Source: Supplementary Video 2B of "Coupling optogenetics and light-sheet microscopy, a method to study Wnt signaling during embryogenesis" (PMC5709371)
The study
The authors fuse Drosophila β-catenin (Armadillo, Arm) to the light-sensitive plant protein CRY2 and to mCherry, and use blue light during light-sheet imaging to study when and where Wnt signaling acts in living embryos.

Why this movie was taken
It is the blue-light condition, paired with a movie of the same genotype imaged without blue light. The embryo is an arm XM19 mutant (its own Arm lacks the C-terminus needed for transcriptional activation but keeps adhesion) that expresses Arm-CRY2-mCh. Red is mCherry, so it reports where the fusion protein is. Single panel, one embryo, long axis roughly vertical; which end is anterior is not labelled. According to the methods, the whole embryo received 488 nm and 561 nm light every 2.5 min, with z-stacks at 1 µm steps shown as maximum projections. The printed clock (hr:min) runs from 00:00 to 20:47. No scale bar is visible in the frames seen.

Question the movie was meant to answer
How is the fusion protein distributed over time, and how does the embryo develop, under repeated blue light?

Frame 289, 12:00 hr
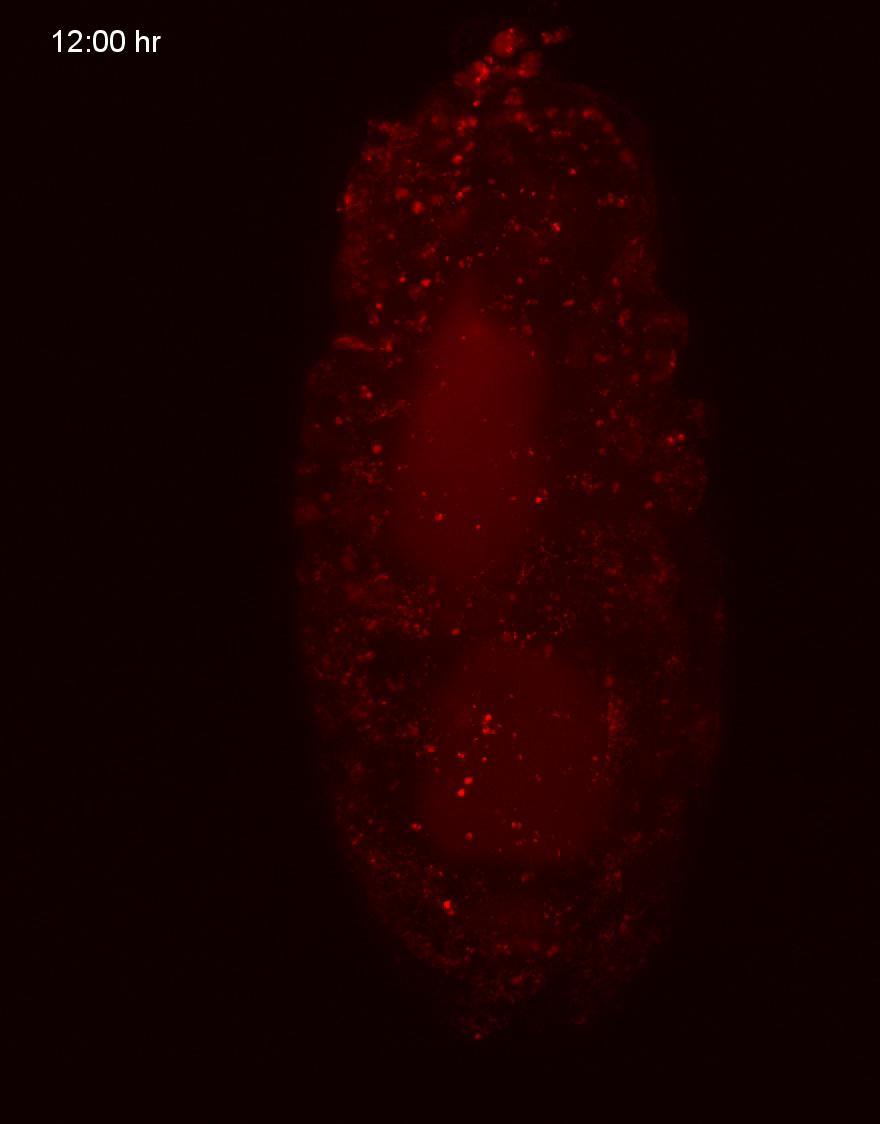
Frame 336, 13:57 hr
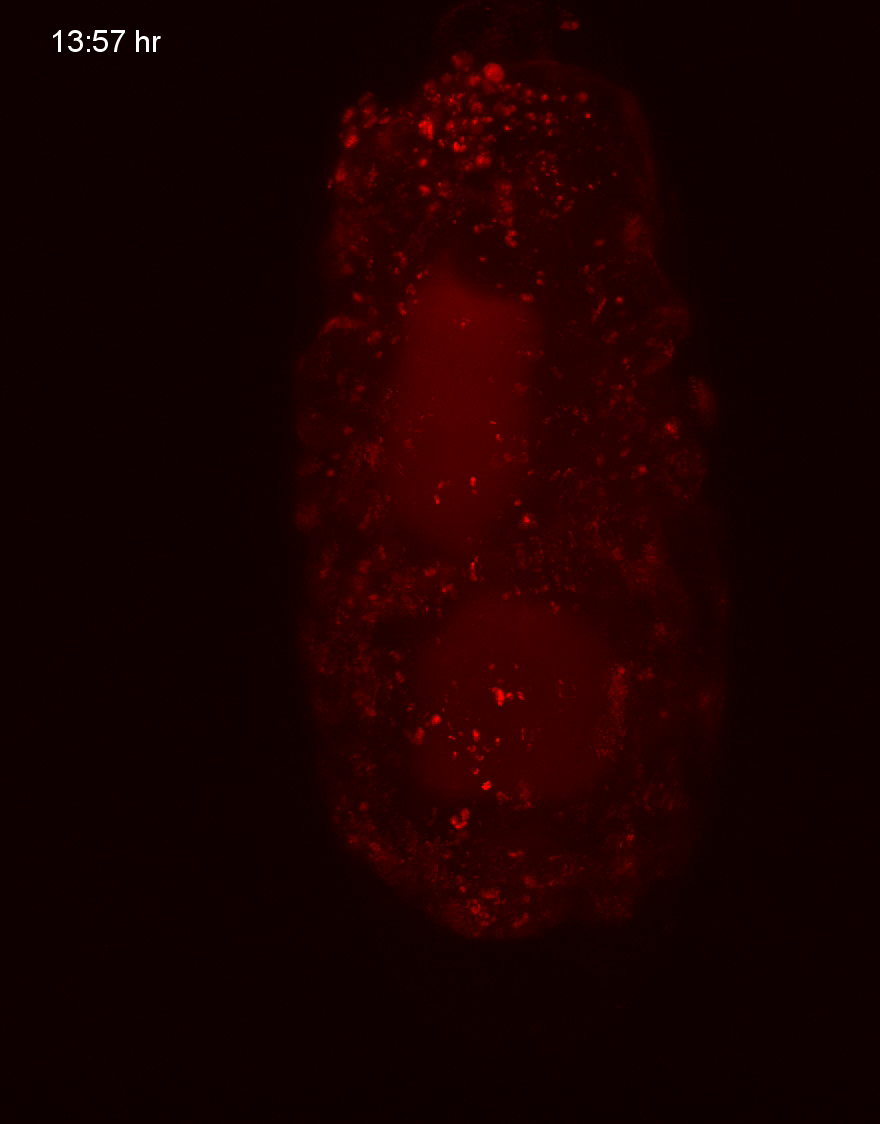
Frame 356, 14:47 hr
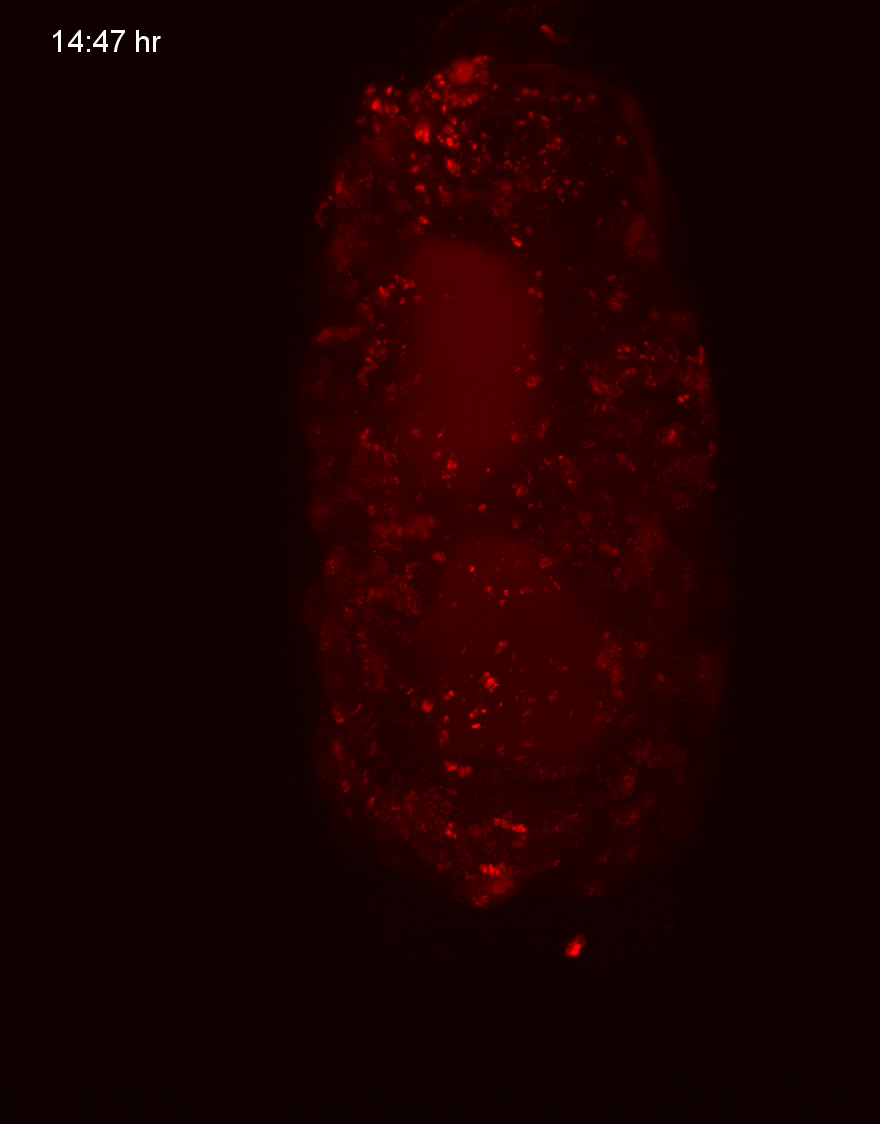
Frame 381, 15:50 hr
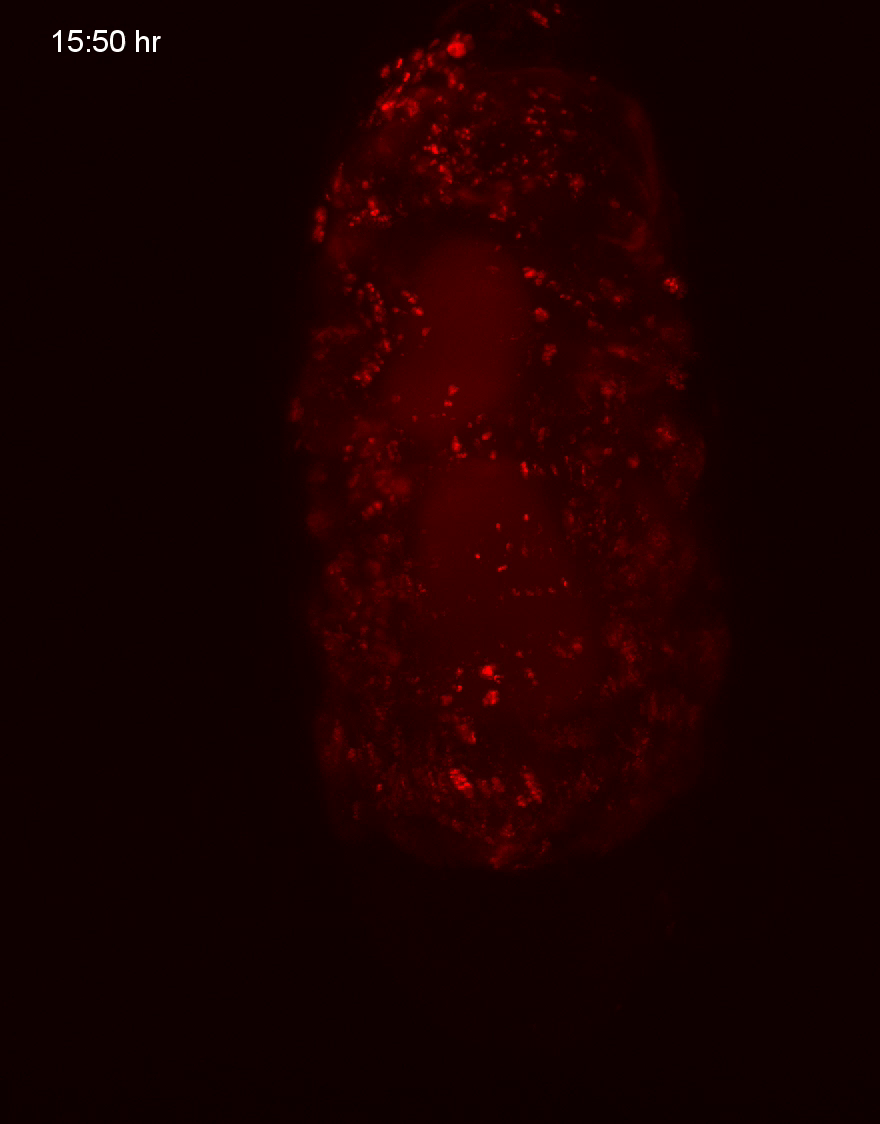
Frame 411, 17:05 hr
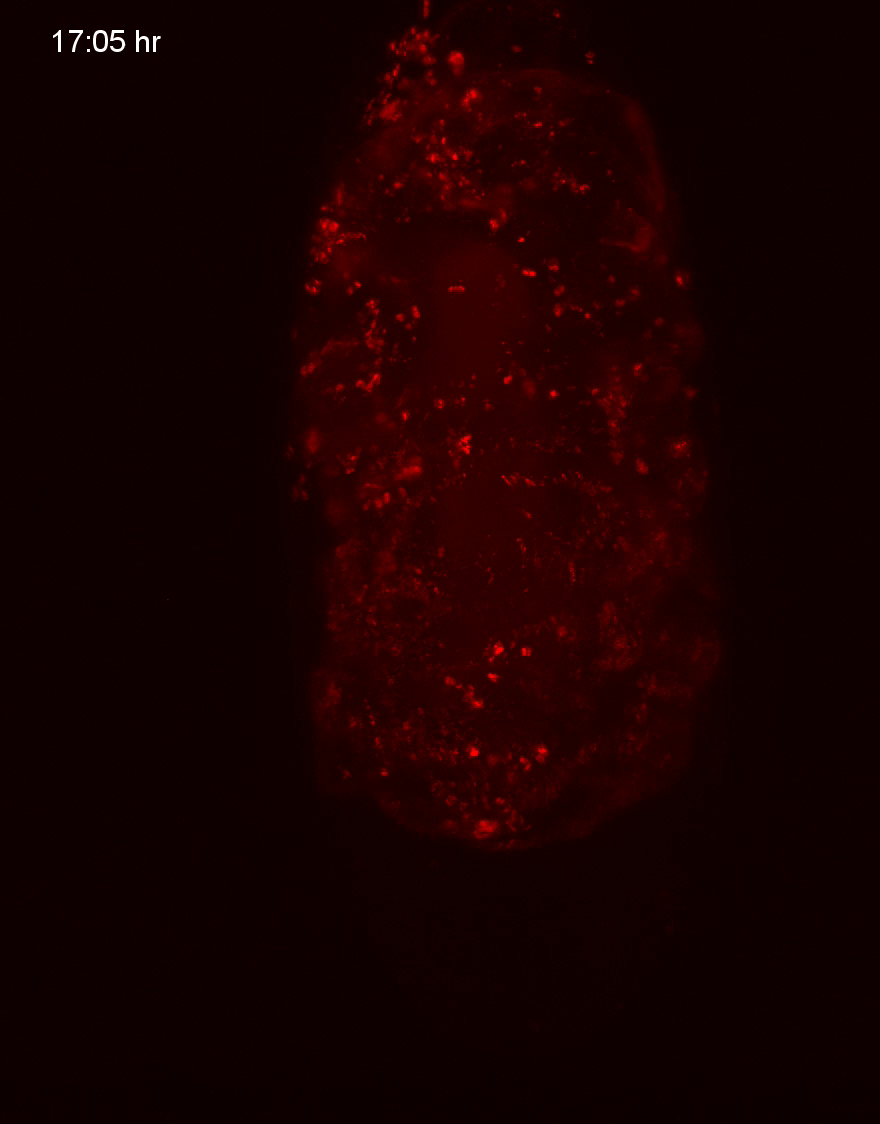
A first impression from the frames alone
The gap between the gut chambers behaves like a constriction in a continuous tube, so a Wnt-dependent gut step may have escaped the block. Frames: two chambers with a darker gap are outlined by about 11:15. Between 17:22 and 17:50 glow repeatedly fills the posterior trunk and returns forward. Established: the middle midgut constriction needs Wingless acting through TCF-dependent transcription. Inference: content that passes between chambers argues against two unfused gut halves, which leaves a constriction as a better reading of the gap. Visceral mesoderm may then have kept Wnt output while the head failed. Against this, yolk could move outside a defective gut, overlying tissue could make the gap, and the expected extra chambers never appear.

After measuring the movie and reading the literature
Late sloshing does not prove a gut constriction
In the one fully lit fly embryo filmed, two glowing sacs are separated by a gap, but the glow is seen to slosh front to back only after the sacs have met and faded and just before the embryo leaks, so the sloshing cannot show that the gap was a normal gut constriction.

The decisive tests, optical sections or gut-layer markers and a second fully lit embryo, cannot be run here. Everything below rests on one embryo.

It does contain two smooth glowing bodies separated by a darker zone from about 10:20 to 16:30. The glow surges into the posterior trunk four times between 17:22 and 17:50, about every 10 min at the available sampling. Anterior and posterior brightness oppose each other (r=-0.71 raw, -0.40 high-passed), and a thin axial streak sometimes joins them. The pixels behind the observation are largely real.

The inference fails on timing. It uses movement at 17:22-17:50 to say what the gap was at 11:15, but the anatomy had changed. The gap was 12-13% of egg length at 12:00-14:15, narrowed to 4% by about 16:30 as the posterior body moved forward, and was faint by 17:00. Three earlier windows show no reciprocal exchange, although one at about 20% of the late size should have shown, marginally in the middle window. Smaller or slower flow is not excluded. The late traffic is therefore no evidence about the early gap.

The traffic also precedes failure. Posterior brightness follows the posterior tip (r=0.74). At 17:52 the axial glow disappears and the left flank lights up, with total light nearly unchanged, and the space behind the embryo fills. Whether the surges ran inside a gut or in the body cavity is untested; deep slices were removed before projection.

Several measurements favour a constriction. The early gap lies near the control cleft position. Its late width matches that cleft, the cleft's own contrast is just as weak, and the bolus fills about the old posterior bounds. Against it, the gap begins two to three times wider and migrates. I therefore do not claim unfused gut halves. Even a true constriction would not imply spared Wnt output, since only the middle one is Wg-dependent.

Other movies: exchange in 0 of 4, judged by eye on sampled frames. Unlit 2A forms several coiled chambers, Arm-EGFP 2C shows a tight cleft, half-lit 3A shows two apposed bodies, and 3B is uninformative.

The source paper already marks these bodies as 'Intestine defect' in Fig. 2E and discusses an intestinal defect. The sloshing and leak are not mentioned in what I read. They are a cautionary detail about a dying embryo, not evidence that a Wnt-dependent gut step escaped.

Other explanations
1. Wg-dependent middle constriction that escaped the block (about 10%). For: gap at 55-57% of egg length at 12:00-13:00, control cleft at 55-58% of embryo length; late width like the control cleft. Against: starts 2-3x wider than that cleft and shifts forward to about 34% of egg length; the paper reports en and wg lowered to about 40% in lit pooled embryos (not gut-specific, so weak).
2. A Wg-independent constriction in a continuous gut (about 20%). For: anterior and posterior constrictions are not under Wg control (PMC11977022); axial streaks and bolus bounds. Against: only one gap seen, wide at first.
3. Gap made by overlying tissue or projection depth (about 8%). For: maximum projection with deep slices removed. Against: both bodies have defined facing ends that move.
4. Late exchange is only rolling or focus change (about 7%). For: unequal gain and loss, link with tip movement. Against: opposed anterior and posterior changes and a narrow streak.
5. Late yolk movement in the body cavity outside the gut: a sub-case of the best reading, not separable here from luminal flow.

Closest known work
Nearest: PMC5709371 (opened), same embryo, two bodies already marked as an intestine defect. Left as new: only the gap measurements, the late sloshing and the leak, in 1 embryo.
PMC11977022 (opened, keyword passages): Wg needed for the middle of three midgut constrictions; Axin overexpression or dominant-negative TCF blocks it; the other two not under Wg control. Same organ and pathway; differs in being a tissue-targeted block, without this late phenotype in the passages read.
PMC9275821 (opened, keyword passages): light-sheet study; CRY2-OCRL inhibition of muscle contractility locally prevents folds. Different CRY2 target.
PMC8722224 (opened, keyword passages): Kah mutants fail or only partly form the first constriction. Different gene.
Searches for unfused midgut and late embryonic gut movement returned no match; the ionomycin paper was not found.

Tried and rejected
Repeated or spliced frames: no near-identical neighbours; the 429-430 jump is continuous in clock and puncta and nearly conserves total light. Bleaching or a display change cannot make opposed anterior and posterior changes. Early exchange: not found in 3 windows, with sensitivity down to about 20% of late size, marginal at 340-380. Two gap-finding scripts locked on to wrong minima after about frame 380 and at frame 400, so widths were remeasured with hand-bounded peaks. The 2C cleft measurement is rough because neighbouring tissue overlaps it. Cannot be run: optical sections, gut-layer markers, Wg target staining, a second fully lit embryo.

